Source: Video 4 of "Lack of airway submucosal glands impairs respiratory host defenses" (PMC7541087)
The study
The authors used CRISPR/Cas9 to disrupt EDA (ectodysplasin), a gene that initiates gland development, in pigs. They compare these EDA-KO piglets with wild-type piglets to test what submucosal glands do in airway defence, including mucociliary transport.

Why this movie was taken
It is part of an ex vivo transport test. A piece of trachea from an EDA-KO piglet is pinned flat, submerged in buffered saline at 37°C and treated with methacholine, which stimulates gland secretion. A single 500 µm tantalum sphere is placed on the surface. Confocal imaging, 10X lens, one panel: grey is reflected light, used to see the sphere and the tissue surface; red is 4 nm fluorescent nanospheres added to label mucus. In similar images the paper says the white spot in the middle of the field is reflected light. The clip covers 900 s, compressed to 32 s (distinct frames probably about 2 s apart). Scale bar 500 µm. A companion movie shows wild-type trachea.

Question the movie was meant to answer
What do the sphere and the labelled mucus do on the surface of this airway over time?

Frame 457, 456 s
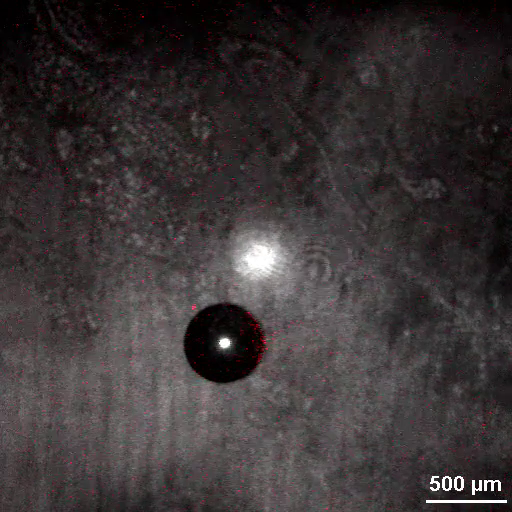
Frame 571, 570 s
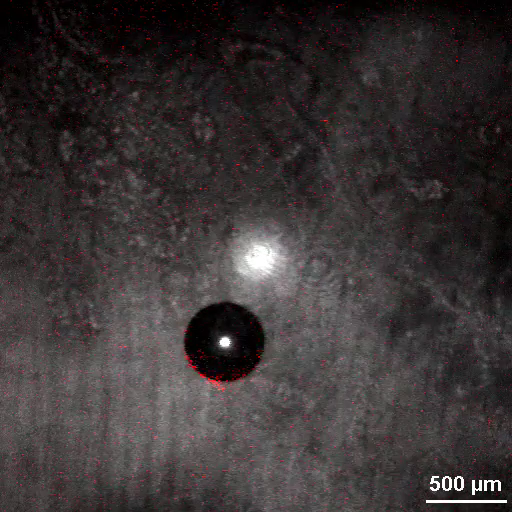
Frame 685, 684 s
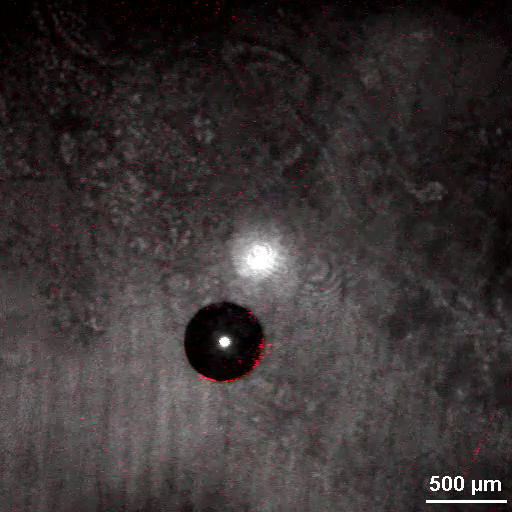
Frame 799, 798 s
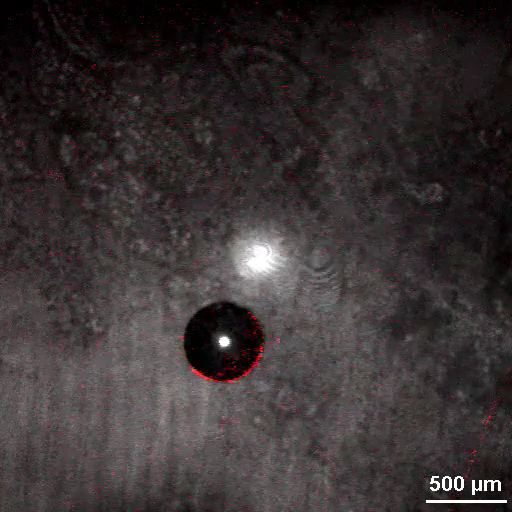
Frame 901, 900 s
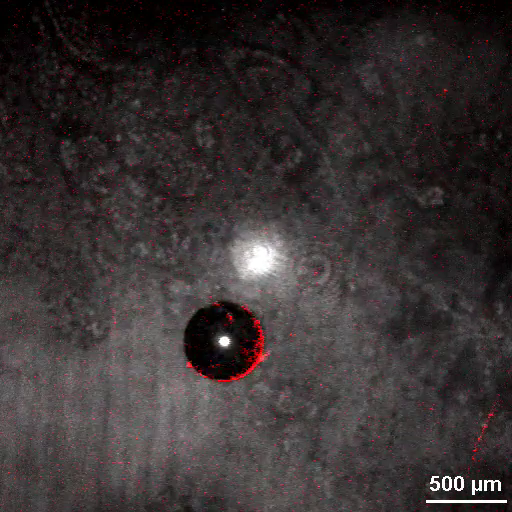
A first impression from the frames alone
The heavy sphere probably spins in place on the gland-deficient airway, turning once in roughly 26-32 s without being carried. Seen: labelled mucus sweeps round the rim always in the same sense (clockwise from above). From about 570 s it returns about every 26 s, and from about 750 s patches on the exposed face move in step with the rim, while the sphere's centre stays within about 30 µm over 15 min. Inference: the surface still delivers mechanical work to a load far denser than saline, but as torque instead of traction. Failed transport in this assay would then mean ciliary force that is poorly coupled to the load, not absent force. The background describes only whether spheres move along, so a spinning but untransported sphere is a distinct state. A mucus coat slipping round a still sphere is the main alternative.

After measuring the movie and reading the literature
Untransported sphere rolls in place on gland-free airway
On a pig airway without submucosal glands, a heavy metal ball turns backwards on the spot about every half minute and is not carried away, which the source paper itself already states.

Airway cilia can move a large object only if something couples their beat to it. In normal pig trachea, mucus strands from submucosal glands do this: in Video 3 a strand tows a 500 µm sphere away. What happens where glands are missing?

What could not be tested comes first. The cilia were not stopped, the metal has no mark, and no force was measured. So rotation is seen through attached mucus only, and its cause is inferred.

In the one gland-free sphere movie, the first reader's observation holds. The sphere creeps about 25 µm in 15 minutes while its mucus turns. A single rotating ball explains the red signal better than a still ball, the reverse direction, spin about the vertical or shuffled frames. Fitted on 570-740 s, it predicts the unseen 770-900 s, and the pattern returns after one turn of about 28 s. Fits and recurrence span roughly 26-32 s.

One correction: this is not a flat clockwise spin. The axis is tilted about 50° from vertical, so the ball rolls and twists together. A patch crossing the face gives nearly the same axis.

Some measurements go the other way. Before 570 s rotation barely beats stillness, and before 390 s there is no marker. The patch fits less well near the rim, and at the longest lag one latitude band turns faster than others. A mucus coat slipping as one shell is unlikely but not excluded.

The control matters for the interpretation. The wild-type sphere also turns before it is pulled away, in the backward sense but three to four times more slowly. So rotation without travel occurred in both filmed spheres, and cannot be called a mark of gland loss. 'Force present but poorly coupled' remains reasonable, helped by a similar ciliary beat frequency in Figure 6C, but 'torque instead of traction' is untested.

The core is not new. The source paper says the spheres 'spun in place due to the action of the underlying cilia', its legend to this movie says 'spinning backwards', and Figure 6D shows and names 'rolling in place'. That paper is the nearest I opened. What is left is small: a period, an oblique axis, and slow turning of one wild-type sphere before towing. Fischer et al. 2019, where the assay comes from, could not be opened, so even that remainder may already be known. The finding is real, ordinary for this paper, and scored low.

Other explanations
1. Mucus coat slipping round a still sphere, about 10%. For: only mucus is tracked; grey texture shows no rotating mark; uneven band speed at 6 s lag. Against: consistent speed on face and rim, overlapping band speeds at shorter lags, return of the pattern after one turn. A rigidly slipping shell is not excluded.
2. Fresh mucus advected along the rim, about 2%. Against: patches cross the exposed face and recur.
3. Aliasing of a faster spin, under 1%: an extra turn per 2 s would need over 800 µm/s at the surface (arithmetic).
4. Drift, duplicates, noise: excluded.
5. Bulk saline flow rather than cilia beneath as the drive: not separable here; it concerns cause, not the rotation.

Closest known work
PMC7541087 (source; opened in passages and Fig 6) is the nearest: same movie, same observation, same ciliary cause. Left over: period, oblique axis, held-out test, and slow rotation of the wild-type sphere before towing.
PMC13345036 (preprint on particle size and transport; opened in passages): pig trachea particle transport; searching for rotat, spin and roll gave nothing about particle rotation.
PMC6485365 (Fischer et al. 2019, origin of the sphere assay): could not be opened, so whether it reports rotation is unknown.
PMC9060506 (abstract only): microdisk recoil in CF pigs, a different failure.

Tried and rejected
Grey texture as a mucus-free marker of the metal: static reflection dominates (still 0.76 vs rotation 0.10 early), uninformative. Rotation before 390 s: too little red. Flow direction from red specks: noise-sized detections, no tracks. First wild-type tracking locked on the scale bar; redone. Wild-type rotation during towing: the late fit gives a different axis, confounded by the trailing strand. First patch prediction ran about one sample behind the patch; a free fit was then made. Literature searches: checks.

